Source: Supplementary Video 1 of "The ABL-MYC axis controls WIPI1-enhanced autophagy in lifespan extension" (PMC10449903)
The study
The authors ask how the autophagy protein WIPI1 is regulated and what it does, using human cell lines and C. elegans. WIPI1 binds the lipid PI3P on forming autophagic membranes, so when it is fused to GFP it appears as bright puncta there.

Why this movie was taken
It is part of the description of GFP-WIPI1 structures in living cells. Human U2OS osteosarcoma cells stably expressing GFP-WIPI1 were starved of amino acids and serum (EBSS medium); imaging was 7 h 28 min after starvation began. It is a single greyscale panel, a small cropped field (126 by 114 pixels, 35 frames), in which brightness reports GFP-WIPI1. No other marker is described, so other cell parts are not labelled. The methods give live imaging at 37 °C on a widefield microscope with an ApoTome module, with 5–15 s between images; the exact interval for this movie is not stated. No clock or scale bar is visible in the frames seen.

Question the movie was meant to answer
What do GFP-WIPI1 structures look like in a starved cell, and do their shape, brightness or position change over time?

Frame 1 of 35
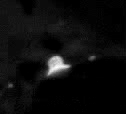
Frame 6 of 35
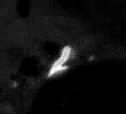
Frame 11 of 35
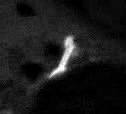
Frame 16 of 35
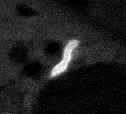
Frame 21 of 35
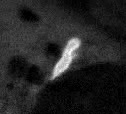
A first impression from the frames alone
A filled WIPI1 dome converts into a long blunt arm within two to three frames while its base stays in place. In frame 1 the structure is a filled dome on a bright, two-pointed base. By frame 2 it is sheared to one side, and by frame 3 it is an arm with edges brighter than its core. The covered area changes little, so a pre-existing WIPI1-coated sheet or flattened sac probably turned or folded about an edge held near the nucleus. Omegasome growth or tubule extension from a vesicle would be expected to add area or draw a thin tube from a body that persists. At the 5-15 s intervals given in the methods, the change takes well under a minute. Such fast hinging suggests a very flexible membrane and perhaps a motor or cytoskeletal pull. The background describes WIPI1 mainly as puncta.

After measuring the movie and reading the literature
Autophagy-protein patch by the nucleus reshapes within seconds
In one starved human cell, one large patch coated with the autophagy protein WIPI1 changes from a rounded lump into a thick arm in about 10 seconds while its foot stays at the nucleus; the authors' own figure already shows this change, and one image plane cannot tell whether a sheet tipped over, the membrane was drawn out, or more of it came into view.

What cannot be tested comes first: this is one event in one optical plane of one cell, with no membrane marker, z-stack, reliable total signal or inhibitor. Sheet, tube, force and flexibility are therefore inference.

What is seen is clear. Late in starvation a large GFP-WIPI1 assembly sits at the nuclear border. A filled dome on a two-pointed base leans to one side, becomes a forked arm one frame later and a straight blunt arm after that. The two base points stay within about 2 pixels; base overlap stays at 0.77 or better while overlap above it falls to 0.14. Background and a neighbouring spot hardly move.

Several measurements go against the first reader. Total area rises 6-23% and area above the base about 40%. The upper part's share of signal relative to the base rises 27-53%, and total signal changes by -19 to +30% depending on the reference. Conservation of WIPI1 is therefore not shown. Bright rims shrink to 0-3% when averaged in frames 3-4. A sheet turned edge-on should brighten as it narrows; the arm does not brighten relative to its base, and at roughly 0.8 um it is too thick for one such sheet.

The best reading remains that pre-coated membrane was reshaped, by tilting, folding or drawing-out (about 60%), with a true hinge at about 25%. Entry of more of a 3D structure into the section is a serious rival (about 30%). The paper's electron microscopy shows that such structures hold several phagophore-like membranes, which suits a stack more than one sheet.

In Video 4, 2 of 3 visible cells have large perinuclear patches that broaden, thin or spread over the nucleus, and 1 ends as a faint patch beside a bright rim line. Images about 54 s apart with large size changes make this support for sheet-like patches, not for fast hinging.

Speed is ordinary. Fig. 5c labels the matching stills 0 and 10 sec, so the tip moves about 0.14 um/s if the bar is 5 um. No unusual motor is implied.

The event is already in the source paper: Fig. 5c prints it and the text calls these structures highly dynamic and omegasome-like. Large elongated perinuclear WIPI-1 structures were a defined class by 2012 (PMC3543385), and large omegasomes include ER sheets and tubules (PMC9562894). What is left is a measured held base and an untested idea, so interest is low.

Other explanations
1) Drawing-out of a thick arm from the dome (the 'reshaped' share not due to a hinge): about 35%. For: width falls 14 to 8 px while length rises; no edge-on brightening; upper share of signal rises as the base shrinks slightly by frame 4. Against: blunt and thick, not a thin tube. 
2) More of a bigger 3D structure entering the optical section: about 30%. For: upper area and upper/base signal rise; spot-referenced total +12 to +30%; hazy patch beside the arm in frames 5-8; single plane. Against: background and spot steady in frames 1-3, base outline little changed, loss on the left as gain appears on the right. 
3) Omegasome growth or WIPI1 recruitment in 10-15 s: about 7%. For: the same signal rises. Against: cytosol-referenced total +3% at frame 3 and -19% at frame 4; slow thickening is seen instead later (8 to 12 px by frame 21). 
4) ApoTome three-exposure motion, compression or rescaling: about 3%. May produce faint rims and intensity shifts, not a new shape that lasts over 20 frames. 
5) Motor or cytoskeletal pull: a cause, not an alternative; untested. 0.14 um/s (scale inferred) is below typical microtubule motor runs of 0.5-1 um/s (established knowledge), so speed gives no evidence for it.

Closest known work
NEAREST: PMC10449903 (source; passages and Fig. 5 opened): the same event printed as two stills. Left as new: only the measured held base and intermediate frame; the sheet idea is untested. 
PMC3543385 (passages opened): GFP-WIPI-1 structures in U2OS sorted into large elongated perinuclear, lasso-like, large circular and small dots; about 31% of wild-type counted as large. Same structure class; rapamycin, counted by category, no time-lapse reshaping in passages read. 'Mainly puncta' therefore undersells what was known. 
PMC9562894 (passages opened): large DFCP1 omegasomes match ER sheets and tubules around elongated phagophores; HEK293, about 1 um, no fast dome-to-arm change in passages read. 
PMC10329651 (passages opened): U2OS omegasomes filmed every 2 s in EBSS expand and constrict over 200-450 s; rings, different marker. 
PMC4987534 (passages opened): early ATG13 structures are tubulovesicular beside ER; no hinging. 
PMC4493456 (keyword passages): review; only reference-list matches, no evidence either way.

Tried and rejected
Drift or gross focus jump: rejected for frames 1-4. Saturation as cause: too few pixels. Uniqueness by frame-to-frame overlap: steps in frames 1-4 are 0.74, 0.64, 0.66, but frames 10-12 give 0.69, 0.67 and frames 33-35 give 0.64, 0.68, so among the largest but not unique. First rim test sampled outside the rim; replaced by a curved-centreline version. Cytosol-normalised signal as proof of conservation: withdrawn, because the spot reference and the upper/base ratio rise. Video 4 as a speed test: images held for 17-18 frames, about 54 s apart (clock); sideways shifts there are mostly under 3 display px but one is 6.6, and depth drift cannot be excluded. Videos 2 and 5: no independent test.

